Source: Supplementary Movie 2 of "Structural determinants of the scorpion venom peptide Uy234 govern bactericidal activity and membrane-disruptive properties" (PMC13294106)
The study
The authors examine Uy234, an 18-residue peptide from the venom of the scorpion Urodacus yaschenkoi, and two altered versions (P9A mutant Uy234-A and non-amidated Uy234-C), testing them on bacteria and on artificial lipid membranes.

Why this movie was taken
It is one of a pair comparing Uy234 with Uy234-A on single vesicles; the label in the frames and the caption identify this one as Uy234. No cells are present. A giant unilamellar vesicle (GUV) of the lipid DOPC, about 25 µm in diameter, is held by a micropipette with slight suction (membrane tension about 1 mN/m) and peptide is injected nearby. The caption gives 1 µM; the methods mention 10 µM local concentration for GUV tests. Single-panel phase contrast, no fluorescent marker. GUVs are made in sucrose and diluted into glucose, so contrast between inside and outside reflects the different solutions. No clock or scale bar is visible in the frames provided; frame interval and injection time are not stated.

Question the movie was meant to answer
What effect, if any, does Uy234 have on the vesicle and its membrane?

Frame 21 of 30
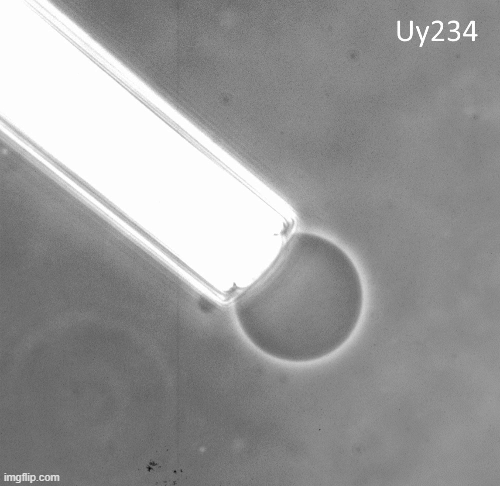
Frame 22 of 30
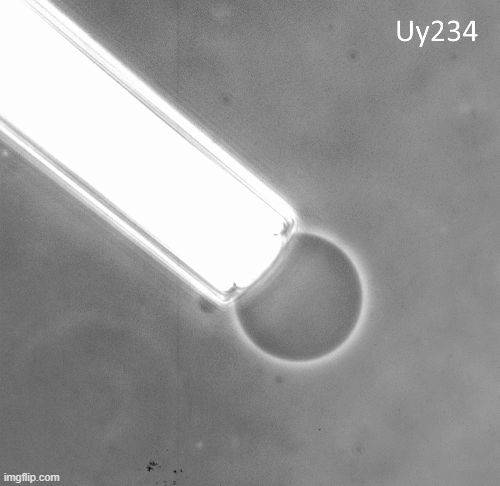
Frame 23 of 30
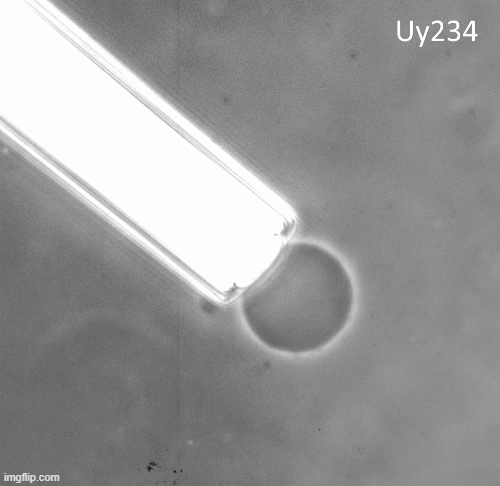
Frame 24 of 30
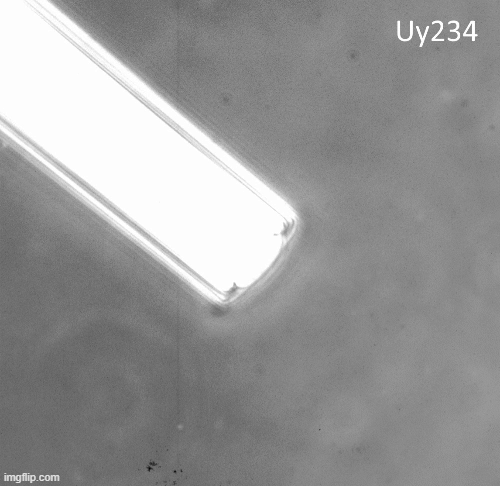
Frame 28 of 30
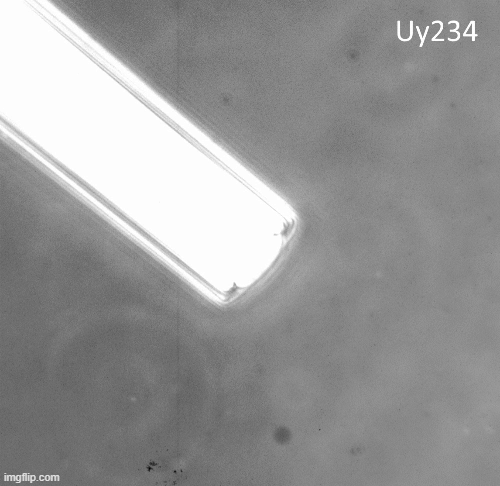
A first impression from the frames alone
The vesicle shrinks almost concentrically instead of retreating into the mouth, so it may be losing its seat. Frames: between 22 and 23 the outline loses about an eighth of its diameter, yet my reading of the contact sheets shows its centre moving by hardly a pixel. The edges pull in by similar amounts on the free side and beside the rim, and the smaller circle looks less cut off by the mouth. Geometry: a sphere kept seated on a fixed opening should move its centre toward the mouth as it shrinks, here by several pixels. The notes say membrane was being pulled in; that alone does not predict a fixed centre. Inference: the vesicle may have lost volume while its contact with the rim narrowed, so seal loss, lipid shedding or loss of the hidden tongue could be part of the failure. If it stayed near spherical, the diameter change means roughly a third of the visible volume and a quarter of the visible area went missing in one step, while the inside stayed dark. One intermediate frame, and glare over the contact line, limit this.

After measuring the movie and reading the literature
Held vesicle shrinks in place before vanishing
In the one frame before it vanished, a peptide-treated vesicle had lost about a third of its visible volume yet had hardly backed into the pipette holding it, because its visible contact with the glass had narrowed; whether it lost its seal cannot be told.

The claim rests on 1 held vesicle and 1 frame, and its key inference, a lost seat, is not shown. The outline in that frame runs along its circle almost to the glass without a neck or gap; the contact line and the tongue inside the pipette are lost in glare, so the deciding test cannot be run.

What is seen is solid. For 22 frames the vesicle is constant in size and place. In frame 23 its radius falls from 63.9 to 55.1 px, about a third of visible volume and a quarter of visible area; in frame 24 it is gone. Its centre moves only 1.3-1.5 px toward the mouth; different arcs and an ellipse give from about 1 px away to 2.7 px toward it. A sphere on an unchanged contact ring would move at least 8.8 px, and synthetic images with such shifts were read back within 0.1 px. Drift and strong frame blending are not supported.

The simplest reconciliation is that the ring did change. Near the rim the half-width falls from 43-48 to 35-38 px, about the size of the opening suggested by two marks on the glass. A contact receding inward by that much would leave the centre almost still. The vesicle may therefore have kept covering the opening while it emptied. The rippled outline and a sudden 20 px jump of a nearby speck fit a slack, fast-collapsing membrane, but do not say whether a pore or a failing seal came first. A halo gap at the bottom could be a hole, yet an equal gap in frame 10 led to nothing.

The inactive variant stays unchanged in 25 of 25 frames. Free vesicles cannot test contact with a pipette, though one shrank strongly under Uy234. Cause by peptide rests on this pair and the authors' statement of repeats.

The paper shows what appears to be this frame in an embedded image with an arrow 'break' on the free side, where I measure no halo dip; the passages read give no shrinkage or contact measurement. In the nearest paper, held vesicles that rupture are simply scored as aspirated within a second. What is left is a measured intermediate of an ordinary lysis event, of modest interest.

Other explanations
1. True seat or seal loss, or a neck (the first reader's reading). For: centre fails the 8.8 px minimum of an unchanged ring; ripple suggests low tension. Against: outline keeps to the circle up to the rim without a neck, and contact half-width 35-38 px still about fills the possible opening. About 0.2.
2. Ordinary pore then aspiration with a fixed contact ring, the common readout. For: vesicle gone one frame later. Against: centre and pole retreat far too little, also for a flattened seated shape (pole 104 px from the seat plane against 90 predicted). About 0.1.
3. Lipid condensing on the surface, as in melittin shrinkage. For: 1 free vesicle in Video 1 shrank with bright material on it. Against: no bright particle on the held one. About 0.07.
4. Tilt, blend, drift or focus. Against: pipette lies nearly in plane (estimate by eye), checks, and interior contrast kept. About 0.03.
The site of the pore is a separate open point: the 91 degree gap is not unique, and at the paper's arrow, near 45 degrees, no halo dip is measured.

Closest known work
Nearest: PMC9040846 (passages read): held vesicles under constant tension; rupture is scored as complete aspiration, time resolution under 1 s. Same: sudden loss on a pipette. Left as new: one mid-collapse frame with a near-fixed centre and a narrowed contact.
PMC12233257 (passages read): DOPC vesicle held at about 1 mN/m; states that a pore leads to aspiration. Differs: nanoparticles, no rupture.
PMC8188222 (passages read): macropores seen as halo gaps; partial bursting can leave a smaller vesicle. Differs: electric pulses or detergent, no pipette.
PMC3705284 (passages read): melittin 'phased shrinkage' with bright particles. Differs: free liposomes, dark field.

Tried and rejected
Strong blending, pipette drift, and fit bias: tested, not supported. Slow shrinkage before frame 22: none. General behaviour of the set-up: absent in Video 3. A pore at the 91 degree gap: not accepted, frame 10 has an equal gap. Neck or flare at the rim: looked for, not seen. My first draft put narrowed or lost seat together at 0.6; a check separates them, so seat loss is cut to 0.2. Literature searches found no paper on seat loss of a pipette-held vesicle; that is a limited search.

